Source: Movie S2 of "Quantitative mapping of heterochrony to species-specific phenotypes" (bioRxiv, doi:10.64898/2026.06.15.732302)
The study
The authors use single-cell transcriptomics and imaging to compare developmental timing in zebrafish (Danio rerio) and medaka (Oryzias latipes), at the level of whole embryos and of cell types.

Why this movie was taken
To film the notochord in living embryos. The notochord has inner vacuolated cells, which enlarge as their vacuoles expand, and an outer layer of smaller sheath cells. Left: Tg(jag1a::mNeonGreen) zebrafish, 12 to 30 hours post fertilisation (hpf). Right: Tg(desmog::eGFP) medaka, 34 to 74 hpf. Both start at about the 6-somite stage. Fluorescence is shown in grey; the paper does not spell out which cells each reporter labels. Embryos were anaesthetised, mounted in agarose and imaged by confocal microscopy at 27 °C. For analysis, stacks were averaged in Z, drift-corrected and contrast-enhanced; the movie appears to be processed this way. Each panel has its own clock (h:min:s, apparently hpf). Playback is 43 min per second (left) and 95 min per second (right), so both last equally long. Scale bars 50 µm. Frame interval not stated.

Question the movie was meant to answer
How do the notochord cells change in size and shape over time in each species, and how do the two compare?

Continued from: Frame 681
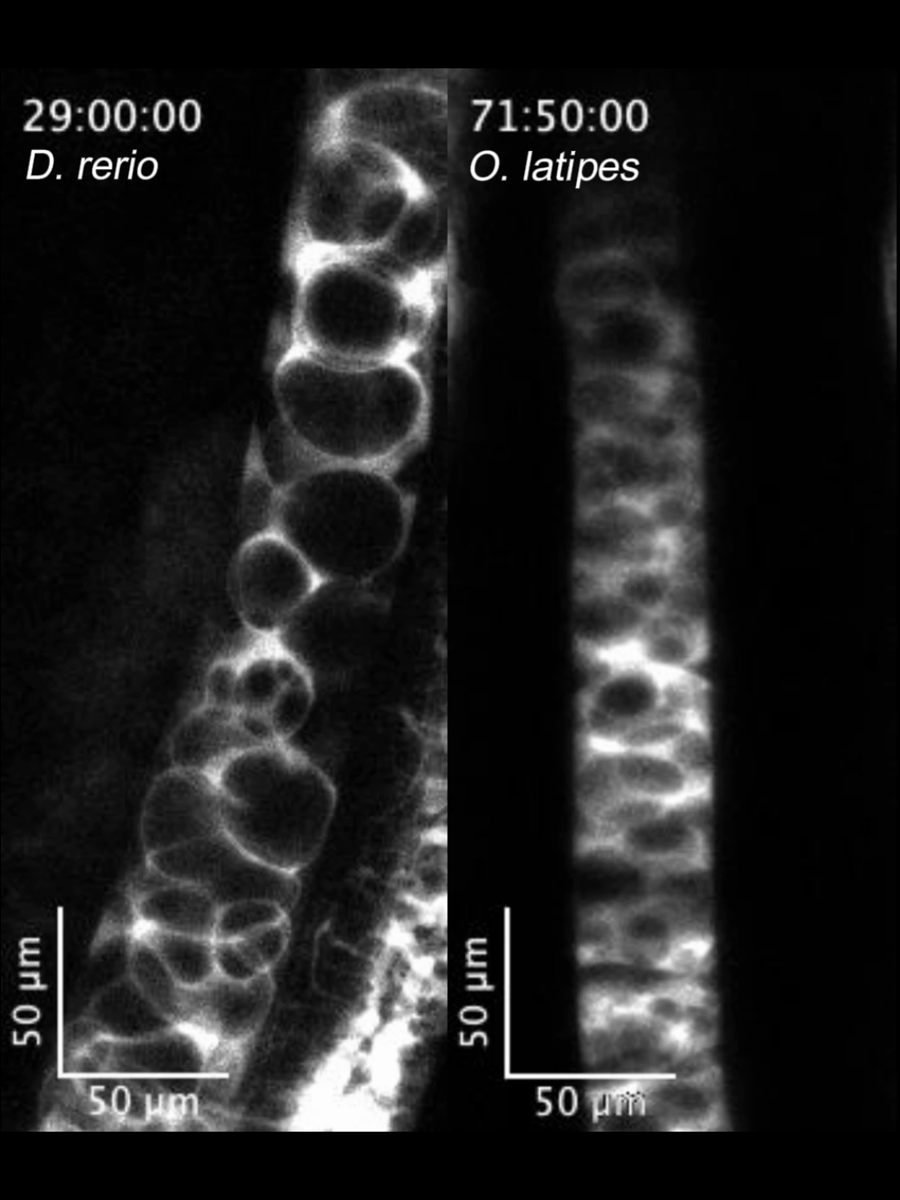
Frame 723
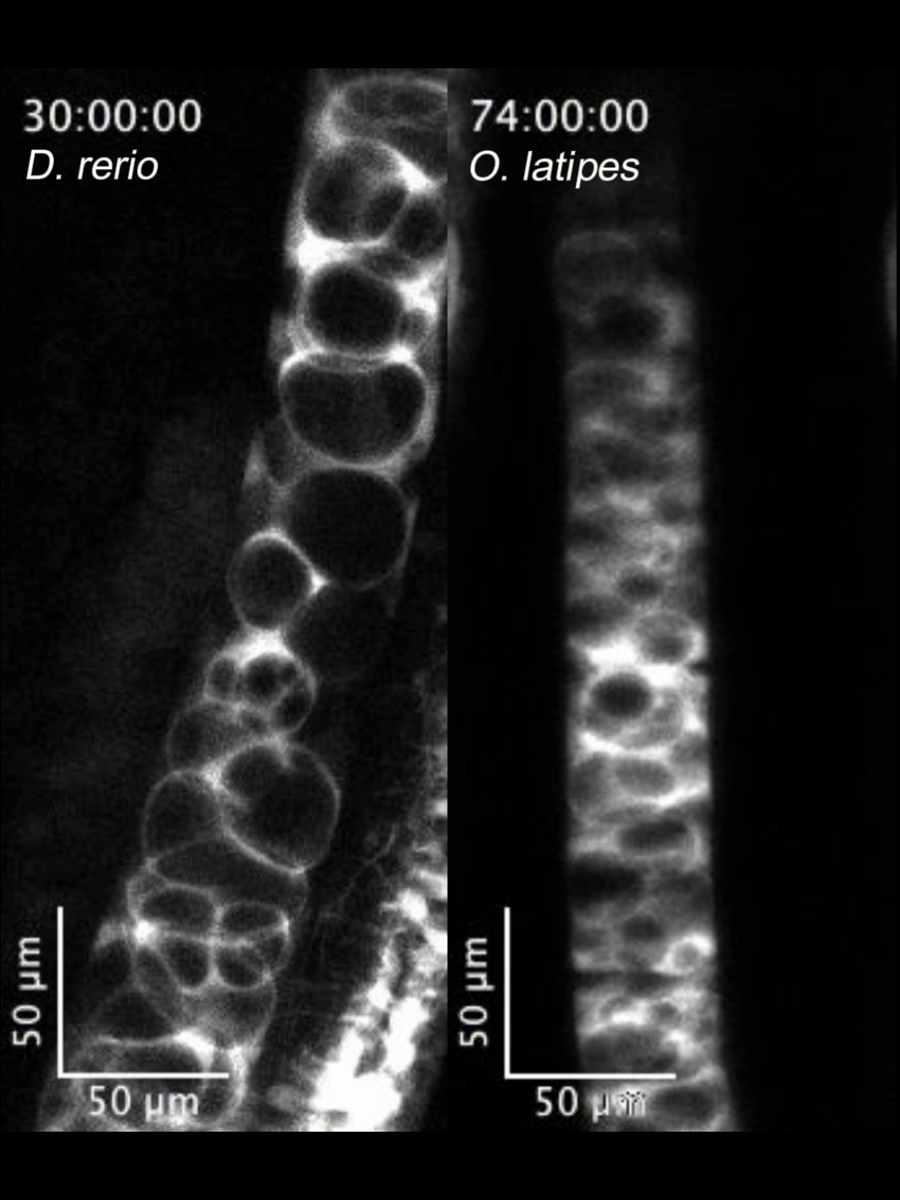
Zebrafish notochord cells are settling into packed, inflated shapes. The upper oval and lower ring stay about equally far apart, so the column's lengthening has slowed or paused over this hour. Remodelling continues inside cells: near the top, one compartment comes to dominate a previously lobed cell, through unequal growth, fusion or a depth shift. The lower ring keeps separate compartments as their walls realign, and the inward spur in the large cell persists. In the neighbouring gap, fine branched processes appear and retract within tens of minutes, probably exploratory protrusions from nearby tissue.

In medaka, vacuoles still grow: the ring beside the junction enlarges, a broad pocket farther down clears to about 20 by 12 µm, and a small ring sharpens near the bottom. Upper vacuoles move about 5 µm farther from the junction, so slow lengthening continues. First pockets appeared roughly 5–6 h into the zebrafish recording but 19 h into medaka's, later than the twofold playback scaling alone would predict, though axial level and reporter visibility could contribute.

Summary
The notochord stiffens and extends the fish trunk by inflating vacuoles inside cells confined by a sheath. In zebrafish, jag1a reporter appeared in a column of flat discs by 14:25–16:30; other work identifies such jag1a-positive discs as future vacuolated cells (PMC9170247). Vacuoles opened from about 17:25–18:40, first in the upper column, and reached the middle and lower parts by 20:25. Cytoplasm was pushed into thin rims and corner wedges while cells domed, rounded and pressed on their neighbours. The column grew in both directions: width rose steadily from about 36 µm (16:30) to 47 µm (22:30) and 50–57 µm in the lower column (30:00). Length rose by roughly 2% per hour until 22:30, then about 6% per hour to 25:05, by when swollen cells sat side by side, and slowed near 30:00.

In medaka, desmog reporter lit the rod by 46:30, after first marking flanking cells that are probably another tissue. Pockets appeared from about 53:10–53:30 and enlarged slowly to 74:00. From that time the rod lengthened by about a third, roughly 2% per hour until 67:30 and more slowly after, while widening from about 28 to 40 µm.

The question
The movie answers partly. Zebrafish inner cells change from flat discs (18:40) through ovals (22:30) and wedges (25:05) to rounded cells, some with compartments about 35–45 µm across (30:00). Medaka cells change from bands (48:50) to cells with small pockets (57:20, 63:10), the largest about 20 by 12 µm at 74:00. First pockets came roughly 5–6 h into the zebrafish recording and 19 h into medaka's, so medaka vacuolation is later and ends less advanced here. Averaged stacks, different reporters and unmatched axial levels prevent a clean rate comparison. Sheath cells cannot be identified confidently in either species; dim zebrafish discs are candidates, but their later size and shape remain unanswered.

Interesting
1. Some zebrafish cells seem to hold several compartments for hours (24:00–30:00), while one septum retracted between 27:05 and 27:30. Vacuoles may grow separately and fuse only slowly, as reported for pre-vacuolar compartments that dock for hours before fusing (PMC7012607). I am moderately sure of the compartments, but not of fusion. Unprojected stacks with plasma-membrane and vacuole-membrane markers would separate multiple vacuoles from overlapping cells.

2. Zebrafish lengthening speeds up around 22:30–25:05, just as cells leave single file and a shared wall tilts. Packing and elongation may both depend on cell size relative to tube width. I am fairly sure of the rearrangement and the timing, less so of the cause. Blocking vacuole growth or weakening the sheath, then segmenting cells in 3D, would test it.

3. The medaka rod widens by about half and lengthens by a third although its resolved pockets stay small. Cell growth, rearrangement or unresolved vacuoles could contribute. Rising signal may exaggerate the early widening, but brightness levels off by about 57 h and the rod still goes from about 30 to 40 µm. Measuring cell and vacuole volumes, and filming past 74 h, would distinguish slower inflation from a different growth mode.

